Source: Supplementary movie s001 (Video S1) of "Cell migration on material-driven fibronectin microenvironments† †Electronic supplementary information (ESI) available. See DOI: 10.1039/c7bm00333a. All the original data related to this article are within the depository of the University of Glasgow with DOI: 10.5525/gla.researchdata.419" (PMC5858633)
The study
The authors coat two chemically similar polymers, poly(ethyl acrylate) (PEA) and poly(methyl acrylate) (PMA), with human plasma fibronectin. The adsorbed protein forms a fibrillar network on PEA and globular aggregates on PMA. They test how this affects migration, adhesions and fibronectin handling in primary human dermal fibroblasts.

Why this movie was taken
It belongs to the migration assay. Fibroblasts were seeded sparsely (5000 cells per cm2) on fibronectin-coated spin-cast polymer and left 3 h to attach before filming in fresh culture medium. The movie is a single greyscale phase-contrast field with no labels. Nuclei were stained with Hoechst for automatic tracking, but no separate fluorescence colour appears in the frames shown. Images were taken every 10 min for 24 h; the 145 frames fit this. There is no printed clock or scale bar. Neither the caption nor the frames say whether the surface is PEA or PMA.

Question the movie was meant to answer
How do the fibroblasts move on this fibronectin-coated surface over 24 h, and does their speed depend on the surface or on time?

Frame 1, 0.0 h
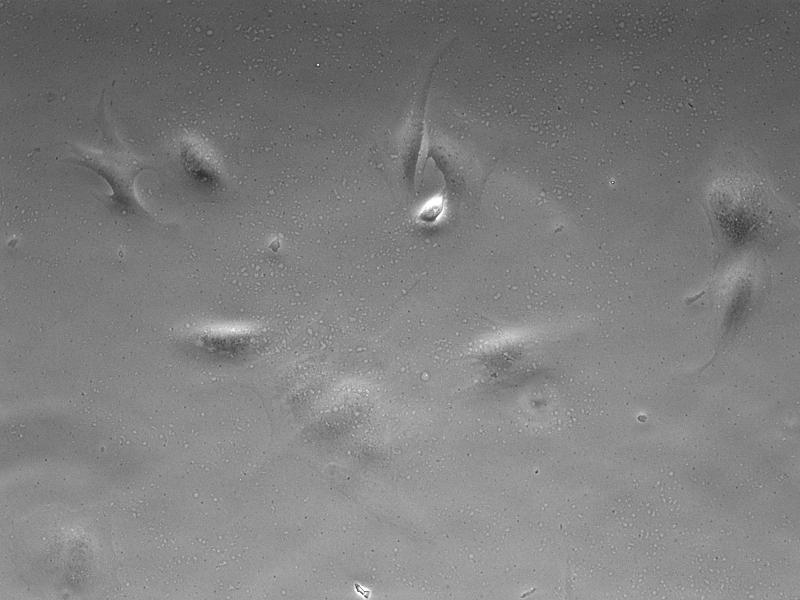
Primary human dermal fibroblasts crawl by binding fibronectin through integrins, mainly α5β1 in other work. Actin polymerisation pushes a lamella forward, new adhesions anchor it, actomyosin pulls on them, and the rear must then let go. Net speed depends on how firmly those adhesions hold, so fibronectin presented as fibrils (PEA) or globules (PMA) could change it. Fibroblasts also pull on, degrade and secrete fibronectin, so they may alter their own track over 24 h. The movie follows displacement and shape; adhesions and fibronectin are unlabelled, and the polymer is not identified.

After 3 h of attachment, most of the roughly ten cells have already spread and many have taken on a polarity. One stellate cell has several pointed arms with concave edges between them, the shape expected when contractile tension is held at a few anchored tips. Another, beside a broad neighbour, draws out a thin tail, probably a rear still attached. Several cells are so flat that only the thicker central region stands out. The compact, bright cell touching an elongated pair is thick and little spread; it could be weakly attached, retracting, entering mitosis or dying. Cells are sparse, so most have open substrate around them, but direction and speed cannot be read from one frame.

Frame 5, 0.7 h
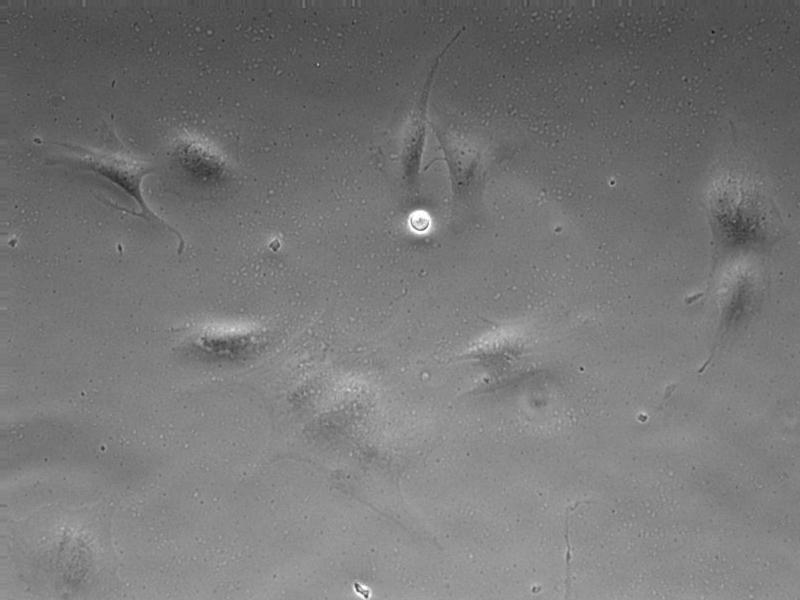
Contractile tension and adhesion are reshaping these fibroblasts faster than they move. The compact cell keeps a tapered link to its neighbour until 0.5 h, then loses it within one 10 min interval and becomes a small, bright sphere. Once its last visible anchor is gone, cortical actomyosin tension would pull it round. This could be mitotic rounding, but detachment or death fits too; division or respreading would settle it. The neighbour now looks broader and flatter, with a thin branched strand between it and the elongated cell, probably a retraction remnant.

The stellate cell lengthens two opposing arms while its upper arm thins and its body narrows. It is probably focusing protrusion and adhesion along one axis, although with both ends extending it has not yet chosen a front. Most other cell bodies shift little. In the right-hand pair, the lower cell's tail begins to give way: it parts between 0.3 and 0.5 h, leaving a small piece at its far end while the near part draws back to a dense tip. The outermost adhesion probably held more firmly than the thin membrane behind it. Over 40 min, shape change therefore exceeds net migration, though slightly sharper focus makes thin processes easier to see.

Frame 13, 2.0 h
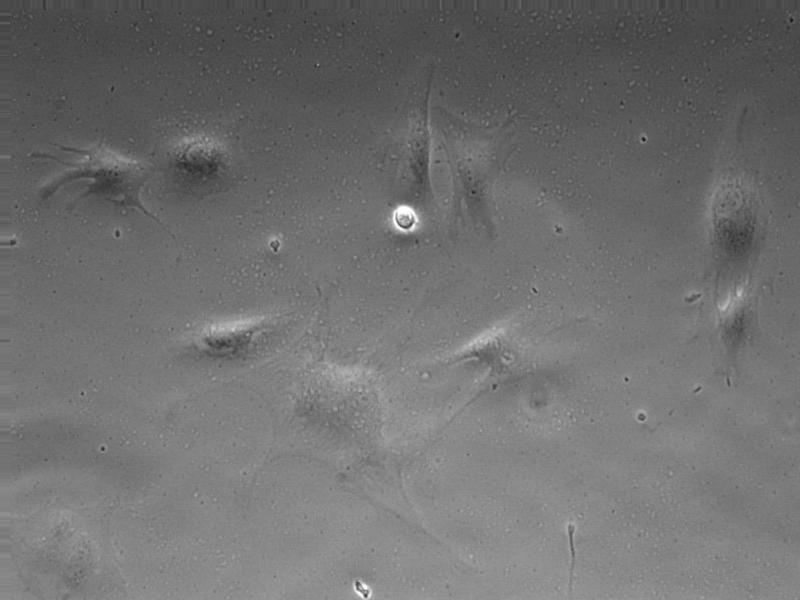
The fibroblasts are now settling which adhesions to keep, and several long processes have given way. The formerly bipolar cell shortens its trailing arm while its opposite end splits into several finger-like protrusions. That end is probably becoming the front, although the body has barely advanced. The elongated cell also pulls in its long upper process, while its broad neighbour spreads into a concave-edged, several-cornered shape, as expected if contractility pulls on a few anchored points. In the pair of cells, the lower one draws in the stub of its old oblique tail, still visible at 1.3 h and gone by 1.5 h, while the detached piece stays behind on the substrate. From about 1.0 h its body thickens where it meets its partner, as expected for release and recoil, and by 2.0 h a straighter tail has appeared. The upper partner lengthens the opposite way.

The round cell has neither divided nor respread after about 1.5 h. It shifts position and briefly puts out a short stalk near 1.3 h, suggesting weak attachment. The lack of division weakens the mitosis reading without excluding it, and death remains possible. Shape change still outpaces net migration.

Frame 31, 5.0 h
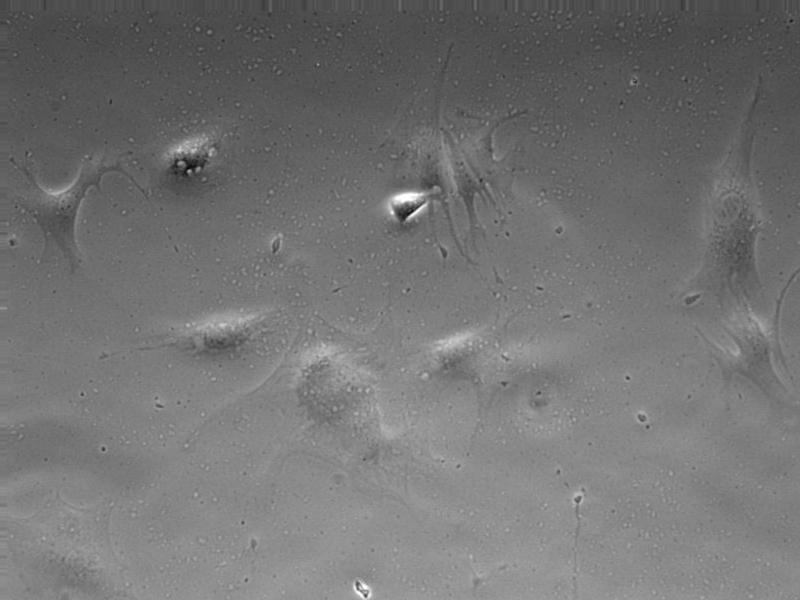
The small round cell has regained its grip, so respreading without division argues against both mitosis and death at 0.7 h. By 2.5 h it is anchored by a tapered point, which stretches until about 3.5 h, shortens, and is lost by 4.5 h. By 5.0 h the cell has reoriented, with a short process reaching its elongated neighbour. It stays thick and bright, so its adhesions probably form but do not mature enough to hold it flat.

The finger-bearing cell now shows clear migration: its body moves toward its fingered end, as predicted. By 4.5 h the fingers give way to a Y shape with a new arm across the old axis and a strongly concave edge, so its polarity is still being revised. The cell it leaves behind contracts and, from about 3.5 h, carries rounded bumps, possibly blebs from high cortical tension or early damage.

The small bright cell right of the central flat one also migrates, its body shifting toward that neighbour by roughly half its own length while it narrows. In the right-hand pair, the lower cell spreads into several arms while its partner lengthens, both holding nearly the same ground.

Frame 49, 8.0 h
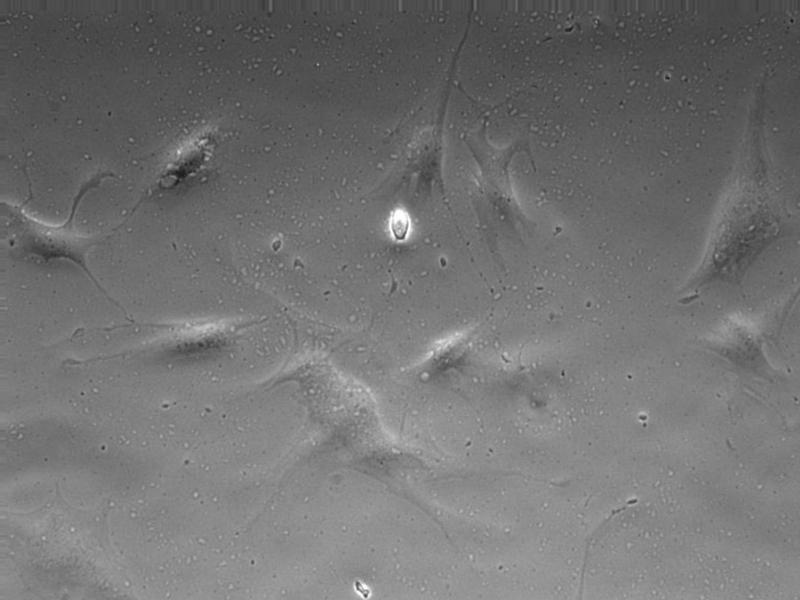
The weakly attached cell fails to hold its grip a second time, which supports the idea that its adhesions form but do not mature. It stays tethered to its elongated neighbour until about 6.0 h, when it also has several short points. From 6.2 to 7.0 h it hangs by one tapered process, and by 7.2 h that process is gone and the cell has rounded up, bright and without visible anchors. A tapered point regrows by 7.7 h, so it is already reattaching and mitosis or death becomes unlikely.

The elongated cell and its broad neighbour separate from about 6.5 h, opening bare substrate between them. The right-hand pair also parts, as the upper cell broadens at its base and the lower one contracts. This could be contact inhibition of locomotion, known in other fibroblasts, or simply adhesion loss.

The Y-shaped cell migrates on with a turn, drawing out a long thin arm behind its body. The blebbed cell lengthens into a spindle and sends a thin process toward it, which weakens the damage reading. The central flat cell narrows and extends long arms while its body advances little.

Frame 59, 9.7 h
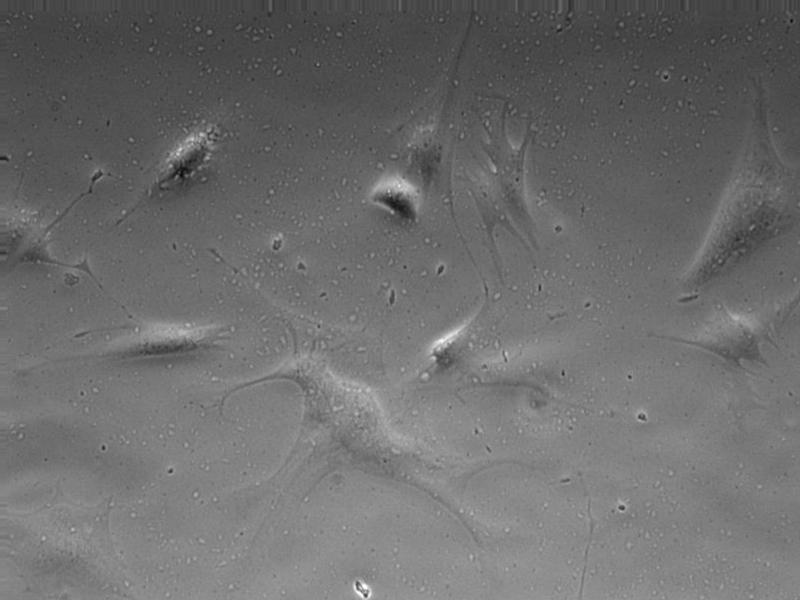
The weakly attached cell regains its grip again without dividing, so neither mitosis nor death explains its second rounding. Its single tapered point lengthens until 8.5 h, when upper corners join it. By 8.8 h it has flattened into a crescent, which it keeps through 9.7 h while its body lies closer to the elongated neighbour. The concave margin between two horns fits actomyosin tension between separate anchors, and this grip leaves the cell flatter than the previous single tether did.

The spindle-shaped cell below the formerly Y-shaped one now truly translocates: its body shifts along its long axis, with a long process ahead and shortening processes behind. The Y-shaped cell moves on too, dragging arms that straighten and thin, as expected of a rear still attached. It has lost its link to the blebbed cell, which still carries bumps along its edge.

The central flat cell's body stays put. One distant sheet-like extension narrows to a thin strand, while another arm sharpens and branches, so it probably redistributes its anchors without committing to a front.

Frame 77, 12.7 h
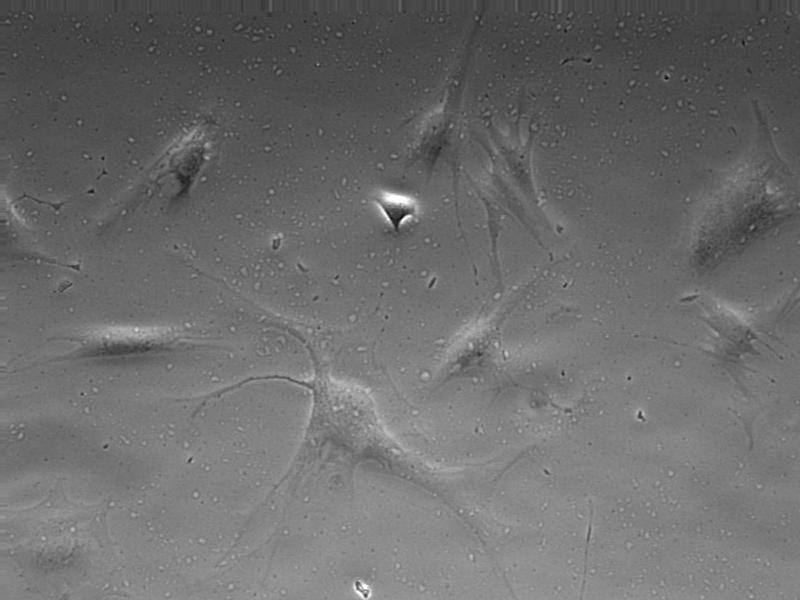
The weakly attached cell loses its grip a third time, after its crescent grip has lasted about two hours. It narrows at 10.7 h, hangs between two points at 11.2 h and is a sphere by 11.3 h, within one 10 min interval. It comes to rest close to where it rounded at 7.2 h, so a contact too small to see may persist there. By 12.0 h it has one tapered foot and by 12.7 h three points with concave edges. Reattaching this fast without dividing suggests a living cell whose contractility repeatedly outpulls immature adhesions.

The central flat cell loses its thin sheet between two arms, mostly between 11.7 and 12.2 h, leaving discrete, sharply defined arms. Loss of lamellar anchors under actomyosin tension would do this, and its body still barely moves.

Meanwhile the spindle cell keeps translocating along its axis, and the Y-shaped cell has mostly left the field. Its dragged arm has shortened, leaving small pieces along its former path, probably torn-off membrane. The small bright cell right of the flat one spreads into a longer, flatter spindle and starts to move back the way it came, so adhesion is strengthening in some cells while failing in others.

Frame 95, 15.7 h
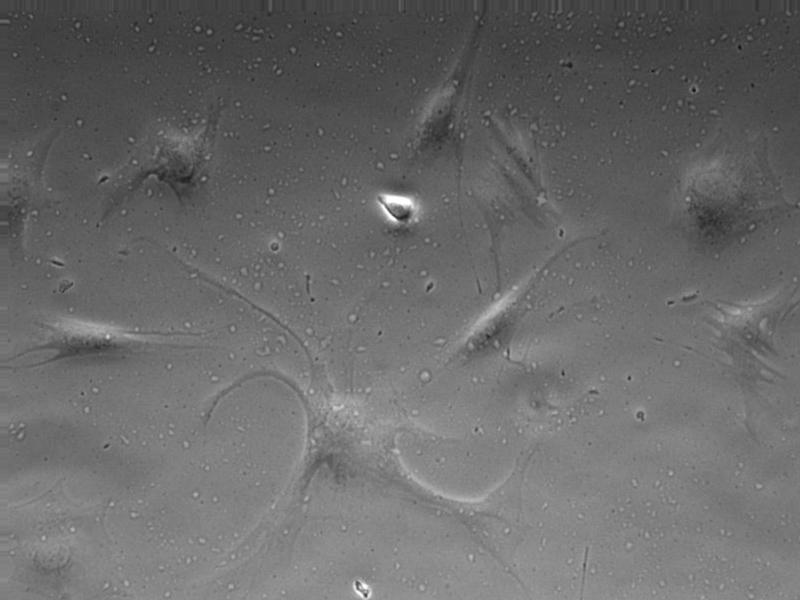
The central flat cell is still redistributing its anchors, now adding protrusions as well as losing them. Its upper margin brightens into a ridge around 14.2 to 14.7 h, probably a ruffle, and thin protrusions follow above and to its right. Between the right-hand protrusion and the lower arm, the edge draws into a deepening arc, as expected of actomyosin tension spanning two anchors. The body broadens and begins a slow shift toward its lower arms.

The weakly attached cell's grip fails again. It elongates from 13.7 h and stretches into two corners and a long tail by 15.2 h. By 15.7 h the tail is gone and the body compact, not fully spherical, suggesting release and recoil from one anchor.

The translocating spindle cell continues slightly more slowly, its leading end splitting into fingers while two thin processes trail. The spindle right of the flat cell narrows and lengthens, reversing its flattening but strengthening its polarity. The elongated cell inches along its long upper process. In the right-hand pair, the upper cell retracts into a rounder shape. A flat sheet now re-enters where the Y-shaped cell left, perhaps that cell turning back.

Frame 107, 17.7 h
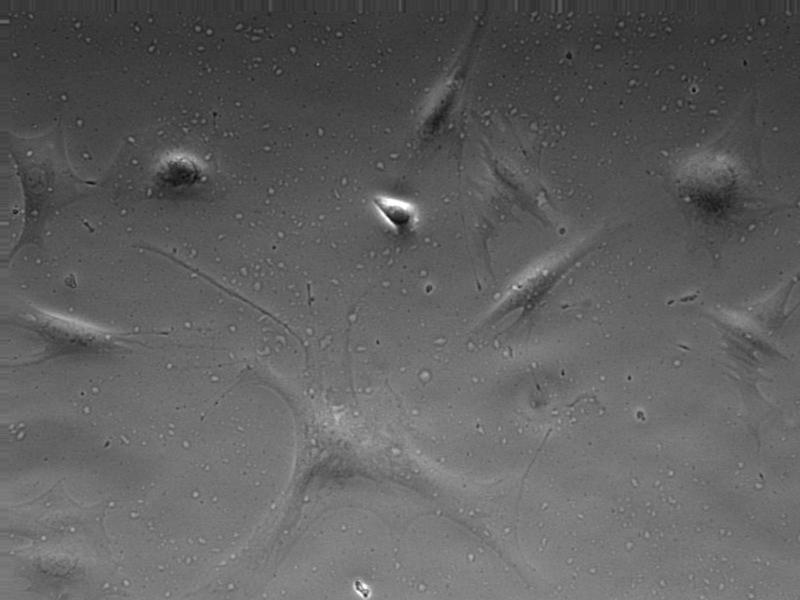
The central flat cell fills in one of its concave margins. The arc between its right-hand protrusion and lower arm flattens from about 16.3 h and is largely gone by 17.7 h, so protrusion there now probably outpaces the tension I stressed earlier. Its hooked left arm withdraws to a blunter corner with fine threads, probably retraction fibres, while the body creeps on toward the lower arms at a steady, slow pace.

The spindle beside it truly translocates: its body advances along its axis after the short rear process releases near 16.3 h, as expected when rear adhesions give way.

The weakly attached cell is spherical a fourth time at 16.3 h, then has one point at 16.7 h and two horns at 17.0 h, again without dividing.

The sheet at the field's edge proves to be a many-cornered cell, perhaps the returning Y-shaped one. As it spreads inward, the neighbouring armed cell loses its arms and domes up by 17.7 h. Contact-triggered retraction is possible, but so is mitotic rounding; division or respreading would tell.

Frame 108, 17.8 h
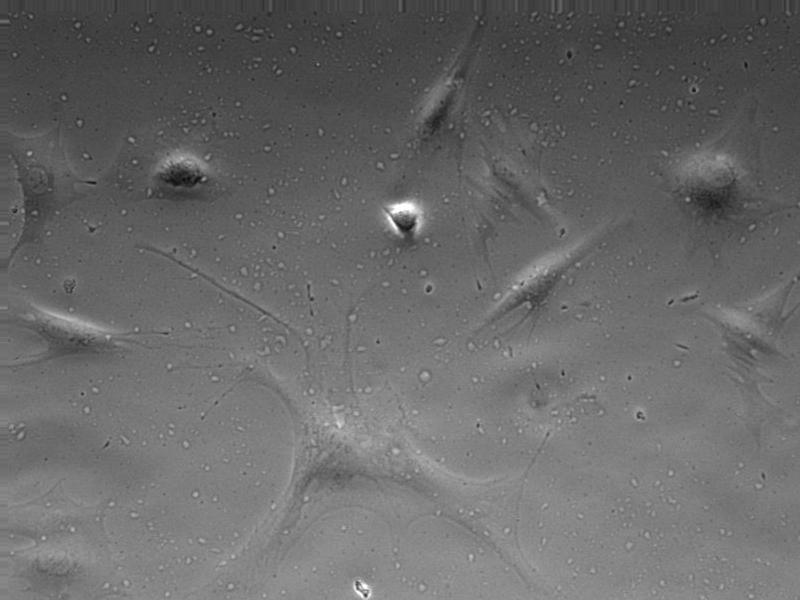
The weakly attached cell is tightening again, with contractility probably starting to outpull its adhesions for another cycle. Over this single 10 min interval its wedge-shaped body becomes more compact and brighter at the edge, and its pointed end draws in toward the body. The point survives, so grip is weakening rather than lost; this cell has rounded and reattached too often for the change to suggest death or division by itself.

The spindle cell keeps its long axis and extends its leading tip slightly, while the fine processes beside its rear look more distinct. They are probably strands still anchored as the edge between them draws in, though their sharpness could partly reflect focus.

The central flat cell hardly moves. Its upper margin now shows a clearer concave edge running to the right-hand protrusion, suggesting tension along that side.

The domed cell near the many-cornered one neither divides nor respreads, so contact-triggered retraction and mitotic rounding both remain possible.

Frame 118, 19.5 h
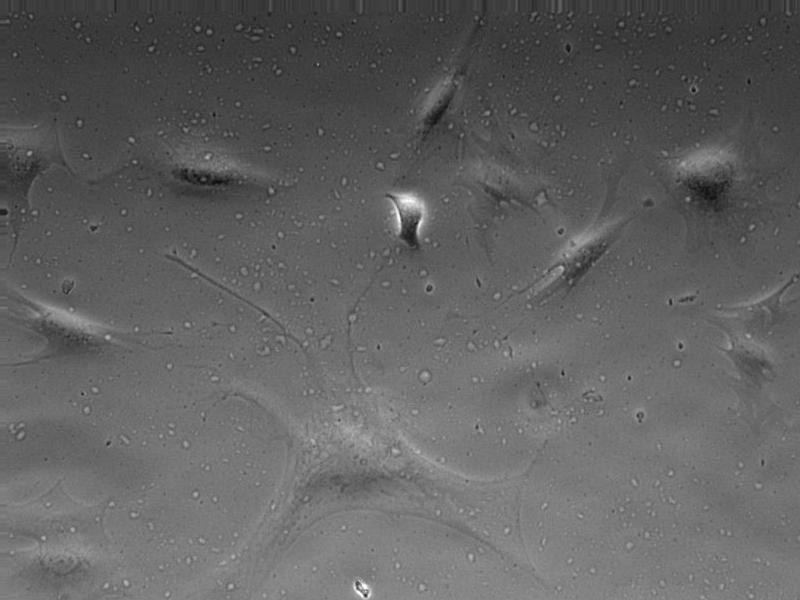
The domed fibroblast rebuilds its adhesions and polarity without dividing, which argues against mitotic rounding. From about 18.5 h it flattens into a spindle and grows a pointed process away from the many-cornered cell, whose body meanwhile thickens and draws back toward the field's edge. Retraction and repolarisation away from a neighbour fit contact inhibition of locomotion, although a thin extension still lies between them.

My reading that the weakly attached cell was about to let go was wrong. By 18.2 h it has a new foot, and by 18.7 h three anchored corners that hold until 19.2 h; by 19.5 h the foot is shorter and broader, so grip is being renegotiated.

The spindle cell translocates clearly along its axis: its leading end gains a second arm while its rear thins into a strand, as expected when rear adhesions release slowly.

The central flat cell keeps creeping toward its lower arms. It loses its left threads, draws in its long process tip and smooths its lower margin from two arcs into one, consistent with tension between fewer anchors.

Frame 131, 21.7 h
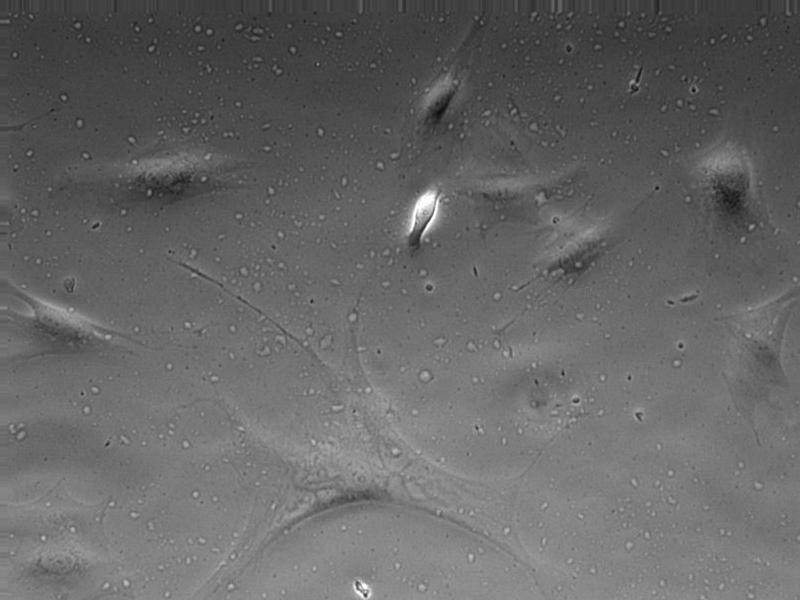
The translocating spindle cell stalls as its leading arms give way. The spread tip of one arm keeps advancing after the body stops, drawing the arm into a thread; between 20.2 and 20.5 h the thread parts, and the tip becomes a separate fragment that compacts by 21.7 h. The tip probably kept enough grip and protrusive force to outpull its thin neck. The other arm then thins while new fingers form on the cell's flank, so it is losing its front, and its body advances little.

The formerly domed cell shifts toward the field's edge once the many-cornered cell withdraws there. It loses their link, shortens the process I took as its escape and extends one the opposite way. Its repolarisation away was therefore not lasting, though regaining free ground can still fit contact inhibition.

The central cell draws its lower margin into a denser arc from 20.7 h while its sheet fills in between the two upper arms. Its body has crept down against that arc, so the upper sheet is more likely a trailing region than a new front.

The weakly attached cell switches between spindle and crescent without rounding, exchanging anchors rather than losing them all.

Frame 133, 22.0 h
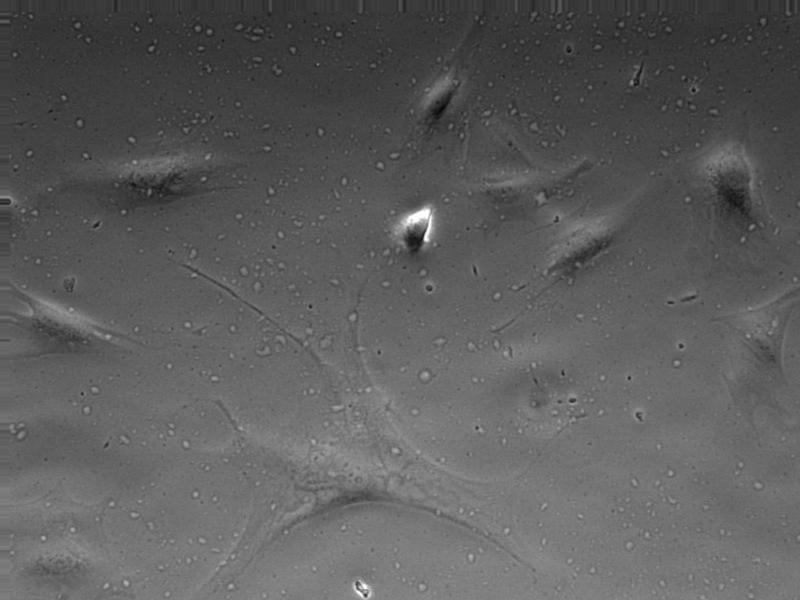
The weakly attached cell loses one of its two ends again. At 21.8 h it is still a stretched spindle, thinned at its upper end and with a broad foot below. Ten minutes later it is a short, bright teardrop. The upper end has drawn down while the foot stays nearly where it was, so the adhesion facing the flat neighbour probably failed and actomyosin tension recoiled the body onto the surviving one. This is a partial release; the cell is not fully round.

The central flat cell's hazy left flank becomes a pointed arm beside a concave edge, as expected if the membrane draws in around a few firm anchors. Its dense lower arc and body hold their position over these 20 min.

The fingered cell nearby also gains little ground, though its flank fingers become less distinct and a fine strand now runs from its lower end toward an isolated rod. Focus may contribute to this, and whether the two connect is unclear. The flat cell at the field's right margin keeps its concave lower edge, but the thin tip below fades without moving, so it is probably thinning rather than retracting.

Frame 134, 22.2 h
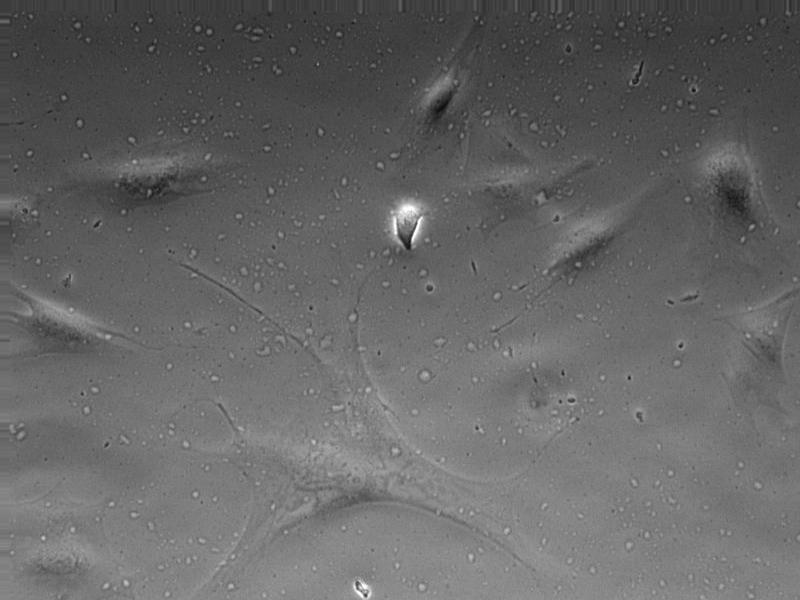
The weakly attached cell carries its recoil further and now seems to hang from a single narrow anchor. At 22.0 h it still kept a drawn-out upper corner above a broad foot. Ten minutes later that corner has been absorbed into a smooth, bright dome, and the lower part tapers symmetrically to one point. This fits cortical actomyosin tension pulling the cell up into a thicker shape once the upper adhesion has gone, while the lower contact narrows. It is not yet a sphere, and after its earlier recoveries this shape alone does not signal division or death.

The fingered cell gains no clear ground. Short fingers on its lower flank are visible again, so their fading at 22.0 h was probably partly focus, and the strand toward the isolated rod persists. The central flat cell keeps its pointed left arm and lower arc without advancing. The flat cell at the right margin keeps the same concave lower edge and faint tip, so its adhesions there are still holding.

